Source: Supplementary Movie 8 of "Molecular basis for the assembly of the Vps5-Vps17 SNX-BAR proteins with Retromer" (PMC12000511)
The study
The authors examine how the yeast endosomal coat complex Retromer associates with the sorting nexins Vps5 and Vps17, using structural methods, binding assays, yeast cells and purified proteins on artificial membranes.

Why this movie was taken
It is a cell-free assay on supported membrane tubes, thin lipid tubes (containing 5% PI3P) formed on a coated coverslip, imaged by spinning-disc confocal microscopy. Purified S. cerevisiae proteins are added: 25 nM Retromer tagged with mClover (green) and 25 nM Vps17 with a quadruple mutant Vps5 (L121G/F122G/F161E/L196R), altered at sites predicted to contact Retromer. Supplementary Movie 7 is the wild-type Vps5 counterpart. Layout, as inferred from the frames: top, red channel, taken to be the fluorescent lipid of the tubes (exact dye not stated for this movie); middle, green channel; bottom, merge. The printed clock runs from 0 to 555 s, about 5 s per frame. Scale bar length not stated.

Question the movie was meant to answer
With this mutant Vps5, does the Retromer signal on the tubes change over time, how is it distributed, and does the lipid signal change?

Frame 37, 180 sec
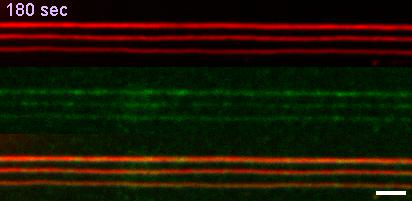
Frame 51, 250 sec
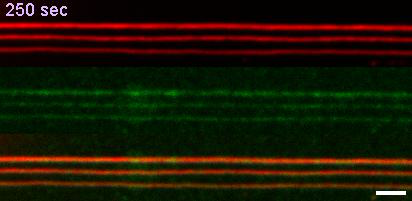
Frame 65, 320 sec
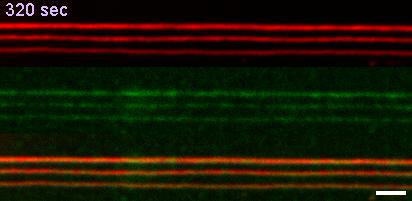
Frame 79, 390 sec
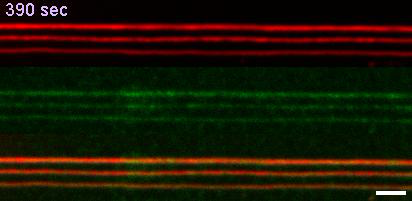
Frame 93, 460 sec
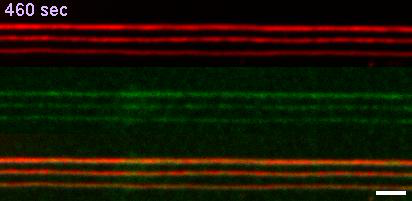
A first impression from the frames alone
Mild membrane beading continues after Retromer has stopped accumulating. Frames: mClover on the tubes plateaus from about 250 s and weakens slightly after about 450 s, yet the lipid on the two brighter tubes grows steadily more uneven to the end, with dim sites tending to be Retromer-rich and some intervening stretches gaining signal. Focus change or uniform bleaching would not move the lipid signal in opposite directions on adjacent stretches. Established: SNX-BAR dimers can bend membrane without Retromer, and lipid signal reports tube size in this type of assay. Inference: unlabelled Vps17 and mutant Vps5 may keep loading or rearranging while Retromer is only a passenger. The mutations would then separate slow, shallow constriction from Retromer-driven dense coat growth. Alternatives are Retromer redistributing at constant total, or a slow mechanical relaxation of lipid after binding.

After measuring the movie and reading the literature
Mutant sorting nexins still weakly bead membrane tubes
With a Vps5 mutant that binds Retromer poorly, two of three membrane tubes in one movie slowly became mildly beaded, with dim (probably narrower) spots holding more Retromer, and the beading went on deepening slightly while the Retromer signal was flat and then fell; what drives that late step is untested.

What cannot be tested comes first: this movie has no labelled sorting nexin, and the paper shows neither 25 nM mutant without Retromer nor a protein-free tube nor a bleaching control. The driver of the beading is therefore unproven.

The beading itself is real in 2 of 3 tubes of one field. Their lipid unevenness rises about fourfold over 555 s; the dimmest, probably thinnest tube shows a weak version that stops growing. Dips stay in place, tube width is constant, and on the middle tube a quarter of positions brighten while a third dim. Growth slows late; the last gain is above zero in 2 of 3 tubes, barely so in one. Retromer is denser at the dips in 3 of 3 tubes, more weakly and in the end not significantly in the dim one. Mean Retromer is flat from about 250 s and falls by the end in 3 of 3.

Does Retromer drop out? Some evidence says so. Late on, its contrast along the dips weakens in 2 of 2 bright tubes while lipid contrast still grows, and at sites chosen early the dim-to-bright Retromer ratio falls in 3 of 3. I had thought signal loss explained the plateau, but wild-type domains lose peak brightness (6 of 6) without losing integrated signal, so they show spreading rather than bleaching. A modest loss remains possible.

Other evidence keeps Retromer involved. With its binding blocked by RT-D3 at 25 nM sorting nexin, the one tube available barely changed, reaching 0.020 against 0.088 and 0.106 in the mutant movie, while the scrambled-peptide tube reached 0.36. That comparison uses another dye, a tagged sorting nexin and unknown tube radii. At 100 nM without Retromer, 2 of 2 tubes beaded, and the paper's text says mutant sorting nexins oligomerise alone.

The most likely reading is a sparse, slow sorting-nexin coat that mildly narrows wider tubes. Residual Retromer help (42%) and Retromer as passenger (38%) are nearly even. Narrowing is inferred from lipid signal, which related work calibrates to radius. The mutations do not cleanly separate two modes here: wild-type tubes also grow mildly uneven between dense domains.

The source paper shows these tubes and plots the Retromer plateau but does not measure their lipid. Sorting-nexin constriction with and without Retromer is established in this assay. What remains new is a modest, unreported low-dose case; the 2023 forerunner paper could not be opened. Labelling Vps17 and omitting Retromer at 25 nM would settle it.

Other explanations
(1) SNX-BARs load or rearrange by themselves, Retromer a passenger (about 38%). For: the late decoupling above; the paper reports that mutant SNX-BARs oligomerise alone, Fig. S13C, D, at 100 nM; 2 of 2 tubes bead in Movie 6 at 100 nM. Against: dose is 25 nM here; near-flat Movie 4 tube, 1 of 1; matching positions, although a passenger would also match. (2) Retromer redistribution at constant total, or slow mechanical relaxation, without further coat growth (about 14%). For: mean flat, pattern fixed; 6 of 6 wild-type domains spread and lose 14-29% of peak green while integrated green is about level or up in 6 of 6 (-3% to +33%, about 320 to 540 s). Against: in 2 of 2 bright mutant tubes a bootstrap did not show Retromer contrast rising during the plateau (CIs -1.34 to 0.13 and -0.67 to 0.22); only the bottom tube did (-2.21 to -0.51). (3) Protein-independent tube instability or light damage (about 5%): no protein-free movie; against it, the Retromer match and Movie 4. (4) Focus, bleaching, codec or illumination artefact (about 1%): constant width, local opposite changes, shift-null, odd/even reproducibility.

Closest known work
Nearest opened: PMC12000511 (source). Same proteins, assay and Retromer plateau; beading by (mutant, per text) SNX-BAR without Retromer at 100 nM. Left as new: the mild, slow beading at 25 nM with Retromer present, its anticorrelation with Retromer, and its small continuation while Retromer falls. PMC13043683 (opened): same assay, SNX-BAR-only coats at 100 nM, lipid signal proportional to radius, more Retromer lets SNX-BARs constrict wider tubes; wild-type Vps5. Gopaldass et al. 2023 (EMBO J 42 e112287), the direct forerunner, was not found in the open collection and was not read; it may already describe mild constriction at low dose. PMC9108610 and PMC5576516 seen as abstracts only.

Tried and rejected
Rejected as causes: focus, saturation (middle tube unsaturated), repeated frames, static green patch. Withdrawn on rechecking: that wild-type domains prove mClover signal loss. Their peak falls 14-29% in 6 of 6 but integrated green is not lost, so spreading explains it and heavy bleaching is not supported; the background falls slightly in both movies (22 to 21; 31 to 28). Withdrawn: that Retromer clearly keeps concentrating during the plateau. That came from sites chosen on the late pattern; the bootstrap supports it in 1 of 3 tubes. Movie 6 re-tracked so both tubes could be used. Not mutant-specific: wild-type lipid also grows uneven away from bright domains in 2 of 2 tubes, 0.034 to 0.074 and 0.023 to 0.052, possibly partly normalisation beside domains.

